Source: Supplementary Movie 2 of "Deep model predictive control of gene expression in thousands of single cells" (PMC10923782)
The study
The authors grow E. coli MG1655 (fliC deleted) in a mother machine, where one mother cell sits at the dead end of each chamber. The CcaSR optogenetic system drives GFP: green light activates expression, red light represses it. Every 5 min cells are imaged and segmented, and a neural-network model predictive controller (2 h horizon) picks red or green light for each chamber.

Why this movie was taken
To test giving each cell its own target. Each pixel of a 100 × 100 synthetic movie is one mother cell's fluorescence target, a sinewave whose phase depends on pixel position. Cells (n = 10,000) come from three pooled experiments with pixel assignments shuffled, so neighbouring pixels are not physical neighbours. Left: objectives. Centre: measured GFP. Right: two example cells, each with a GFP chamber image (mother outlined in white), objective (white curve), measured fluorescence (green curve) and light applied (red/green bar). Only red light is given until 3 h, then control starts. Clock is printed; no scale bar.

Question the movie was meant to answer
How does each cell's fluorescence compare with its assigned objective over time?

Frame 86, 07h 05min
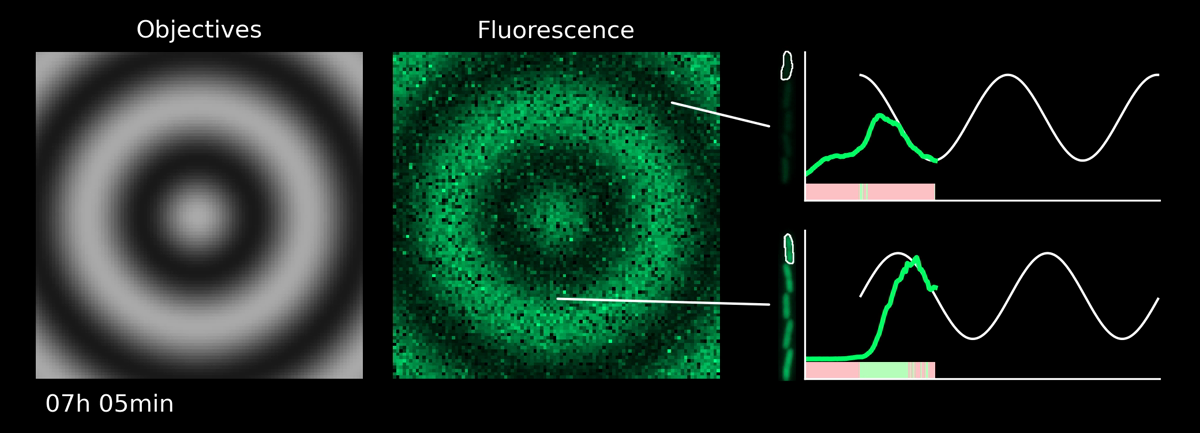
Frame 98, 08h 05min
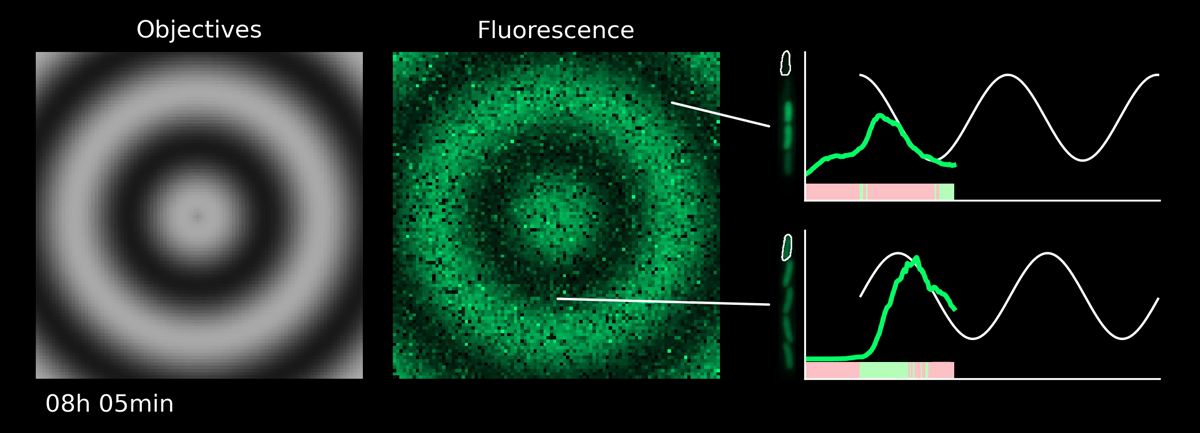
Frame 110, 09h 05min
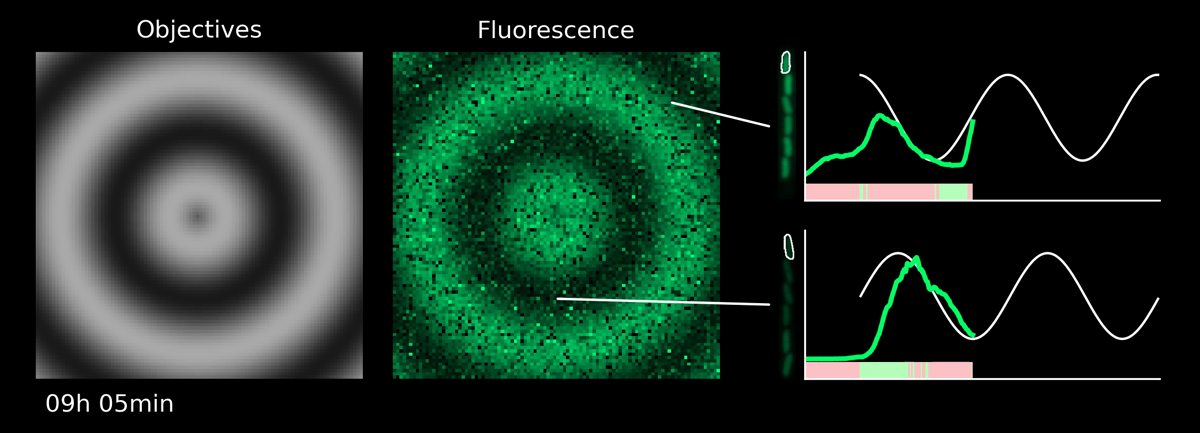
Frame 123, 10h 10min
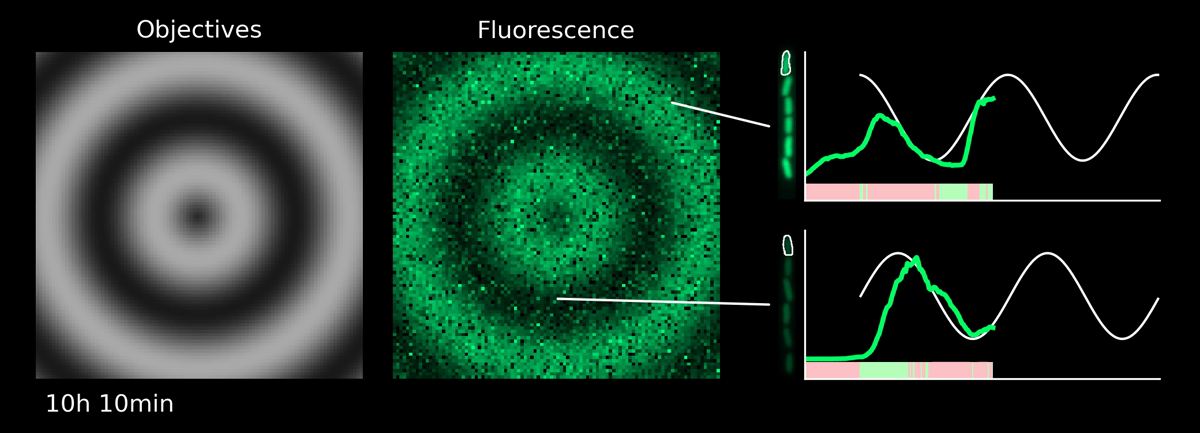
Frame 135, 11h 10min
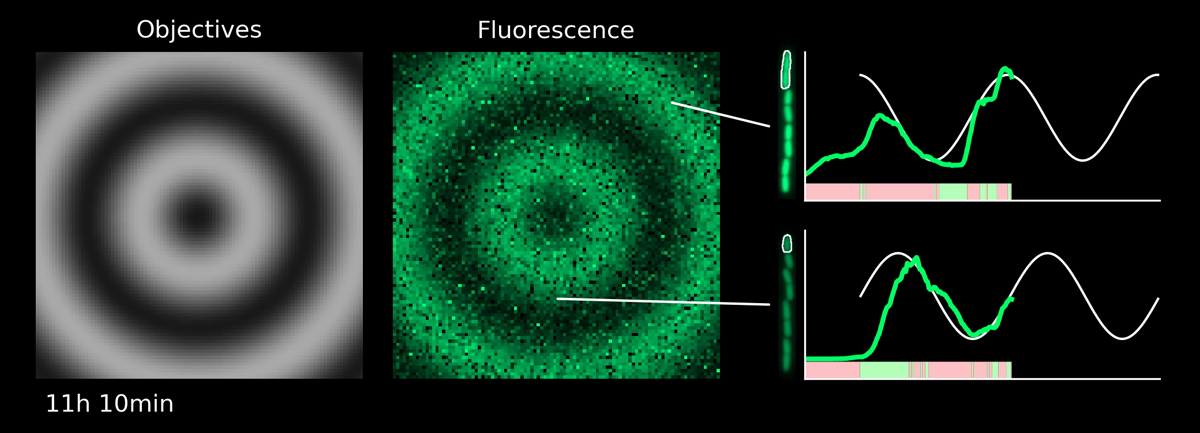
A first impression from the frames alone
One mother's response to green light changes greatly between cycles, suggesting a temporary refractory state after long red. Brief green pulses just after 3h are followed by a large GFP rise. After about 3.5 h of red, sustained green from about 7h15 gives no rise until about 8h35. After another long red period, brief pulses at about 15h10 give a rise by about 15h45. The light clearly reaches the chamber during the failure, because mates farther from the dead end brighten by 8h05-8h25 while cells next to the mother stay dim. A fixed mutation or faulty illumination therefore fits poorly. Inference: CcaS, its bilin chromophore or CcaR may have run low in the mother and her closest relatives, or the promoter may have been temporarily unresponsive. Red duration alone does not explain it well, since the later long red period was followed by a short lag. This is one cell, and the light programmes differ.

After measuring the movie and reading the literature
One bacterial sister answered light late
One bacterium took about 70 minutes of steady green light to start switching on its light-controlled gene, while its newborn sister in the same chamber began within about 20 minutes; this sister difference was seen once and its cause is untested, but slow responses occur in many of the other cells.

Untested first: nothing in this movie reports plasmids, sensor proteins or neighbouring chambers' light, there is no short-red comparison group, and the sister difference was scored in one chamber only.

The first reader noticed a mother cell that seemed deaf to green light for over an hour, then answered promptly a cycle later. The trace and light bar bear this out. Green was unbroken from about 7:25, yet GFP drifted down to about 420 units and turned up only after 8:30. The mother divided about every 35 min throughout, so she was not dormant.

The images change the family story. The brightest cells are not distant mates; they descend from the mother's own sister, separated at about 7:15 as green began. That sister was brighter by 7:45 and its progeny saturated the display. Older mates responded moderately. The mother and her next daughter stayed low until the clade brightened together at about 8:40-8:50. The bright sister and the dark later daughter crossed the same stretch of chamber one cycle apart, so a fixed lighting fault is unlikely. But exit-side cells here were brighter at other times too, and 'green' is only the absence of a red pulse under a constant green lamp. Stray red that changed with time remains possible.

A refractory state caused by long red fits poorly within this chamber, since sister and older mates shared the red history, and a later 38-frame red period was followed by a short lag. The population cannot settle it: after at least six hours of red, high-target cells gained 250 units in a median of 40 min, but 19.5% of 3,479 took 70 min or more, and there is no short-red group.

Slow responses are not rare. By objective lag, 25% of 9,394 episodes were as late; by deficit, 14% of 12,204; by onset time this cell sits near the slowest tenth. Long lags recurred only weakly in the same cell (0.28 versus 0.17). In Movie 1, 2 of 3 cells had a slow episode.

The best account is known biology: responsiveness of this plasmid-borne sensor drifts within and between cells. Chait et al. built that hidden variable into their controller, and the source paper's comparison model carries it. What is left as new is one sister split, possibly from unequal sharing of plasmids or sensor parts; that is inference. Fig. 3E plots the trace without comment in the text I read. I did not view the image of Fig. S13.

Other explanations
1. Red-induced refractory state (about 10%). For: follows about 3.5 h of red; lags at 3 h, after at least 6 h of red, had a long tail (19.5% took 70 min or more), and I have no short-red control. Against: D1 and older mates had the same red and responded; a later 38-frame red period was followed by a short lag.

2. Light reaching the mother wrongly, or stray red from neighbouring chambers (about 15%). 'Green' means that the 60 ms red pulse is left out under a constant green LED ring. For: exit-side cells brighter at several times; clade recovered together. Against a fixed fault: D1 and D2 travelled the same path with opposite results. A spill that changed over time is not excluded.

3. Slow growth or dormancy (under 3%). Against: regular 35 min divisions.

4. Segmentation, display or tracking fault (about 2%). Against: chamber images agree with the curve, and the 100 x 100 panel holds the same trace at pixel (15,84), r = 0.996.

5. D1 is the odd cell (runaway or high-copy expression) and the mother merely slow (about 15%, overlapping the best explanation). For: D1 progeny far exceed every other cell in the chamber. Against: older mates also rose before the mother.

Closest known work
PMC5688142 (Chait et al. 2017), opened and read in passages: same mother-machine CcaSR control in E. coli; models an unmeasured 'cell responsiveness' E(t) that varies between cells and in time. Same: temporary, cell-specific changes in response to light. What is left as new: a single sister split in response timing at green onset, not described in the passages I read.

Not opened, abstracts only: PMC10960800 (plasmid-mediated phenotypic noise in MG1655) and PMC3902917 (high-copy plasmids randomly partitioned at division); PMC12012879 (plasmid multimers in MG1655), a check. They make the proposed cause plausible but do not concern CcaSR response times.

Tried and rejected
How unusual is the delay? Three measures, which do not fully agree: 25% of 9,394 low-starting episodes lagged their objective as much; 14% of 12,204 had as large a deficit; and set against the 3 h onset (n = 3,479; median 40, 75th percentile 60, 90th 95 min to +250 a.u.) this cell's 85 min lies in the slower quarter, near the 90th percentile. So slow but not exceptional. The movie's lower cell took 60 min.

Recurrence: 1,376 paired cycles, rank correlation 0.14 (p = 1.5e-7); long second lag in 0.28 of 323 cells with a long first lag versus 0.17 of the rest. Weak memory, so little support for a lasting cell property.

Clustering in time: 0.19-0.24 of episodes had a lag of 0.6 h or more in every window from 5.5 to 15 h, so no experiment-wide failure.

Limits: per-cell light is unknown in the 100 x 100 panel, so these are tracking lags; the 3 h group was selected by target, not by recorded green; dead or plasmid-free cells may inflate the tail. Regression on red duration could not be run.

Growth arrest was rejected. A fixed positional light fault was made unlikely by D1 versus D2, but brighter exit-side cells at other times count the other way.

